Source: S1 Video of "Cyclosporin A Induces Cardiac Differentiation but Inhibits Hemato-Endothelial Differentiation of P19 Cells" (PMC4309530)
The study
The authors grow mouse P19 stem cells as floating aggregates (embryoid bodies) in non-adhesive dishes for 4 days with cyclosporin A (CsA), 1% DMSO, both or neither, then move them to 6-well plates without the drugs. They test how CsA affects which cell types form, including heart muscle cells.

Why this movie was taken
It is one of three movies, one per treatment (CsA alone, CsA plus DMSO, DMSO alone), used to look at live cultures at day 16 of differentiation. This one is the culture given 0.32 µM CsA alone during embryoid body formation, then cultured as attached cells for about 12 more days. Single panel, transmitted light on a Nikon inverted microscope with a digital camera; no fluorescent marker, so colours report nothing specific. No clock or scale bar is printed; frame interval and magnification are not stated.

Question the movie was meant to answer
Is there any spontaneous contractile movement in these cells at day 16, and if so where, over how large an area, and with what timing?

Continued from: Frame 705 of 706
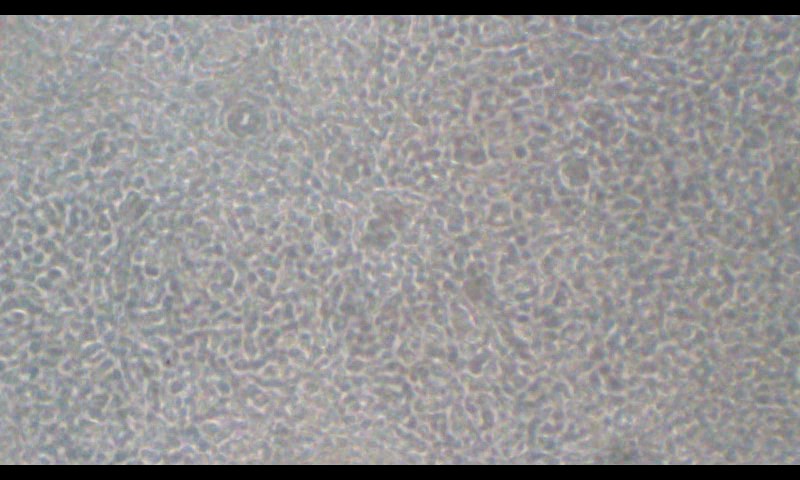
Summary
By day 16, P19 cells exposed to CsA only as embryoid bodies form a crowded, attached and probably multilayered sheet containing two small contractile groups. The upper coarse cluster near the centre beats from frame 11 to frame 705, about 32 times: neighbouring borders converge on it within about two to four frames, by less than a tenth of a cell width, and recoil within about four more. The lower coarse cluster, below and right of centre, is at rest until about frame 201, then contracts about 11 times up to frame 627 (for example at 245, 299, 341, 369, 417, 449, 481 and 571), drawing its strand slightly towards it in the stronger pulls. Between beats both return to the same resting place. The sheet beyond them does not beat, and its slow common drift over the movie is not contraction. Changes in how sharp the strand looks, including those at frames 377–387, 517–527 and 699–705, come without border movement and follow image brightness and noise.

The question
Yes, there is spontaneous contractile movement, at two clusters. The upper moving patch is about six or seven cell widths across, some 2–3% of the field; the lower is about four to six by three, about 1%, plus a tug along its strand. Physical size cannot be given without a scale bar. The upper group's intervals are 16–34 frames, median about 22, or about 1.4 beats per second if recording was at 30 frames per second, which is not stated. The lower group is slower and intermittent, at 20–90 frames. Their order and delay vary, so they are not synchronised. Beat times are good to about two frames, and a very brief beat could be missed. Movement of this kind fits immature cardiomyocytes, but cardiac identity cannot be read from these images.

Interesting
1. The two groups lie only a few cell widths apart yet beat independently. Non-muscle cells between them probably conduct poorly. Moderate to high confidence in the independence, low in its cause. Calcium imaging across the gap with connexin 43 and troponin T staining would test it.

2. Contractile cells are sparse here. In the companion movies of cultures given DMSO, alone or with CsA, larger moving areas appear, roughly a sixth and a third of the field, and part of the DMSO-alone sheet beats at a similar median of about 22 frames but much more evenly. One field per treatment cannot establish a treatment effect; counting beating foci over whole wells, with an untreated culture, would. In mouse embryonic stem cells CsA increased cardiomyocyte formation, and another calcineurin inhibitor and an NFAT inhibitor did not reproduce this (PMC3043062), so calcineurin need not be the route here.

3. The large rounded profile right of centre jerks weakly, always in the same direction, near frames 7, 317, 367, 421, 445, 481 and 527, out of step with the clusters. It could be a third, weak contractile site or a loosely held cell. Moderate confidence that it moves (least at 481, where the image refreshes), low in the reason. Calcium imaging and focus stacks would tell.

